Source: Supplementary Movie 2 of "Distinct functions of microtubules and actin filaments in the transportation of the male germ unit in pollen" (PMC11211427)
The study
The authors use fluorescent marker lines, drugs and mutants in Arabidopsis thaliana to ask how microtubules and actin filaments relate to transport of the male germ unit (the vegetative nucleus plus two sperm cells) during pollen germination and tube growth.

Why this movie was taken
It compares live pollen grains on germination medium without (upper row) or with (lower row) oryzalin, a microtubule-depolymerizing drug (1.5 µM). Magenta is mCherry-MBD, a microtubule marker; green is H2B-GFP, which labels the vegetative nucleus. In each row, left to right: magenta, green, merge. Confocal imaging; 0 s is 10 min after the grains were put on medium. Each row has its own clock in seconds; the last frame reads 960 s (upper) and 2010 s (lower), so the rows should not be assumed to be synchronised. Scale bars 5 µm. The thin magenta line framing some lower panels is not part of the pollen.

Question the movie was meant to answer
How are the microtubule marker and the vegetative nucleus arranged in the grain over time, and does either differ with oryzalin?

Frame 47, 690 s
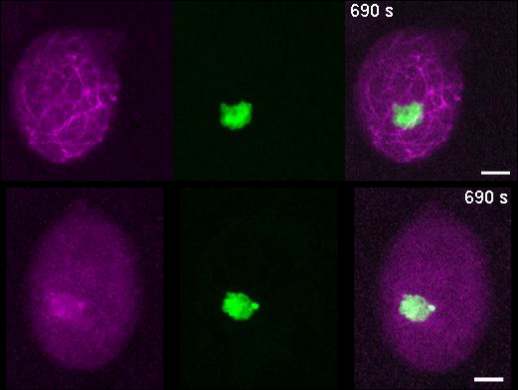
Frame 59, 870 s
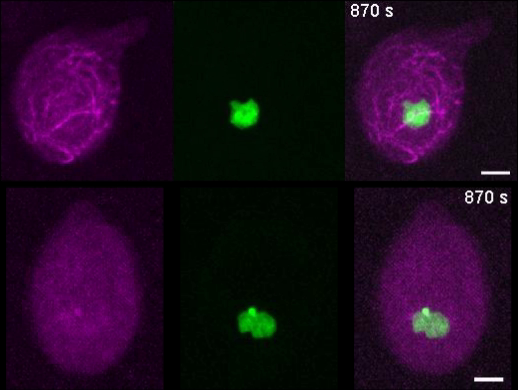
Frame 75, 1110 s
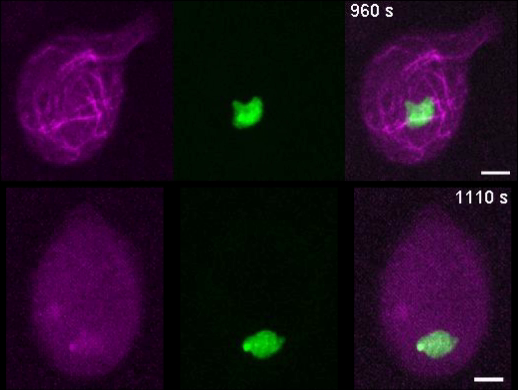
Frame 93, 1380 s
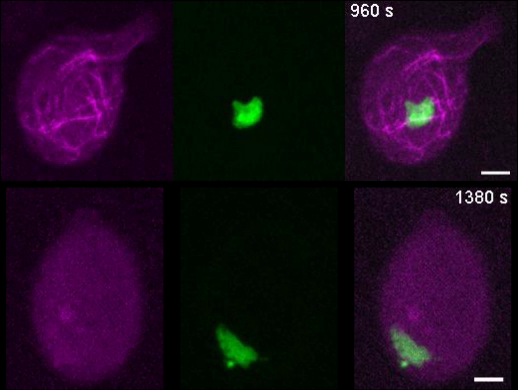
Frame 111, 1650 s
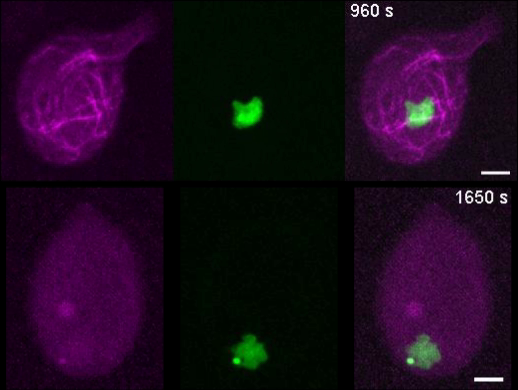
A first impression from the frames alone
A compact mCherry-MBD body seems to be left behind when the vegetative nucleus departs, and overlaps it again 15 min later. Seen: until about 720 s the marker is concentrated at the nucleus. As the nucleus moves away, that excess weakens. A compact patch, sometimes ring-like, appears by 930-960 s near the nucleus's former place. It stays almost still through the nucleus's first excursions, is touched by the nuclear neck at 1890 s and overlaps the nucleus at 1920-2010 s. It lies away from H2B-GFP for most of this time, so it is not bleed-through. Inference: part of the early perinuclear signal may have been a separate body beside the nucleus, such as a sperm cell with drug-resistant microtubules. The male germ unit would then have loosened and later come back together. Left-behind perinuclear material or a marker aggregate fits equally well. Established: sperm cells in Arabidopsis pollen tubes can carry a microtubule cage.

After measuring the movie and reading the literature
A glowing body lags the wandering pollen nucleus
In one drug-treated pollen grain, a small body carrying the microtubule marker came into view where the nucleus had been, stayed separate from it (up to about 7 micrometres) for a quarter of an hour, and was then overlapped by the returning nucleus; it might be the sperm cells, but no sperm marker was filmed.

This is one event in one grain, and the test that would name the body, a sperm marker, was not filmed.

Pollen carries two sperm cells tied to the vegetative nucleus. The source paper removes microtubules with oryzalin and finds that the nucleus roams farther in the grain, taking it as a stand-in for the whole unit. The first reader noticed a magenta body that seems to stay behind.

The body is there. In 28 of 28 images from 1020 to 1830 s it is stronger than any other spot in the grain interior away from the nucleus, and it has almost no green signal, so it is not bleed-through. It is suggested at the nuclear rim at 870 s, above background from 900 s, outside the nucleus by 930-960 s, and up to 7.3 µm from the nuclear edge at 1320 s. It weakens at 1860 s; the nuclear neck reaches it at 1890 s. From 1920 s a compact peak sits in the nuclear outline, and the nuclear magenta excess rises by at least as much as the free body carried. It is a filled spot of about 2.5 µm, not a ring, and it moves by up to 3.6 µm, part of which may be grain drift.

'Left behind' is less secure. The glow around the nucleus had lost two-thirds of its strength before the main departure, and whether the body already lay beneath the nucleus could not be resolved.

Its identity is open. Sperm is narrowly favoured (about 45%): the paper's Fig. 3a,b shows the marker around sperm touching the nucleus in untreated grains. Against it, Fig. 3a's outline is hollow and larger, the body's steps do not follow the nucleus, and the related body in Movie 5 keeps beside the nucleus. An aggregate or autofluorescent cluster is nearly as likely (38%): the body does not fade with the cytoplasm, and Movie 5 has static puncta too. Even if it is sperm, a stretched link is as good as a broken one, and overlap is not reattachment. None of 4 other movies shows the event.

Fig. 4a prints the body in two panels without comment. The authors speculate that coordination between nucleus and sperm is lost without microtubules, and PMC7921805 reports occasional germ unit disassembly in tubes. What remains new is this single uncommented event. The authors' H2B-GFP/DUO1:tdTomato line, imaged in oryzalin-treated grains, would settle whether sperm stay while the nucleus roams.

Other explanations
1. Marker aggregate or autofluorescent organelle cluster, about 38%. For: excess does not decline with the cytoplasm over 1020-1740 s; filled; steps independent of the nucleus; Movie 5 has a persistent static cluster of puncta that the nucleus passes over. Against: first detected at the nuclear rim; one body, not a cluster; moves up to 3.6 µm; weakens at 1860 s.
2. Perinuclear material shed by the nucleus, about 12%. For: place and time. Against: perinuclear excess had lost two-thirds before the main departure and reached about zero by 840 s, before a separate patch was secure; the patch then persists in oryzalin.
3. Other, including another organelle, about 5%. Bleed-through, noise or compression is excluded for 1020-1830 s.
Not a rival of identity but untested: the body may have been there all along, hidden by the brighter perinuclear signal or by focus. The test for it before 870 s was inconclusive. This would remove 'left behind' while leaving explanation and rival 1 standing.

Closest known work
Nearest: PMC7921805 (opened; abstract and search passages only): occasional germ unit disassembly in Arabidopsis pollen tubes, with sperm moving independently; cites oryzalin slowing sperm transport. Same: nucleus and sperm can part. Differs: tubes; no marker body, oryzalin-treated grain or return in the passages read.
PMC11211427 (source, opened): same marker around nucleus and sperm in untreated grains; lost coordination without microtubules as a speculation.
PMC11286290, PMC11828830, PMC8062503 (not opened; search openings only): germ unit connections and mutants in which association or transport is altered.
What is left as new: only the uncommented body, its separation and overlap in one oryzalin grain; that it is sperm is not shown.

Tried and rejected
Not possible with these data: sperm marker, z-position, untreated grain matched for visibility, a second oryzalin grain.
- Ring shape: rejected; filled profile.
- Mass balance: perinuclear loss (24.5k at 690 s) exceeds the patch (about 7k), but most decline came before departure; proves nothing.
- Continuity before 870 s: inconclusive. No secure spot at 780 or 840 s (scores 12.3 and 15.3, below the elsewhere maxima), and the candidate position jumps at 690-840 s. Bleed-corrected nuclear baseline drifts (-2.6k at 1020 s with the patch outside, -7.6k on average for 1080-1830 s). The same test does detect extra signal at 1920-2010 s.
- Stepwise coupling: none. Tether: none seen.
- Grain drift: centroid moves by up to about 6 px; not corrected.
- Literature: four searches of openly licensed titles and abstracts found no report of this event; this is a limited search.

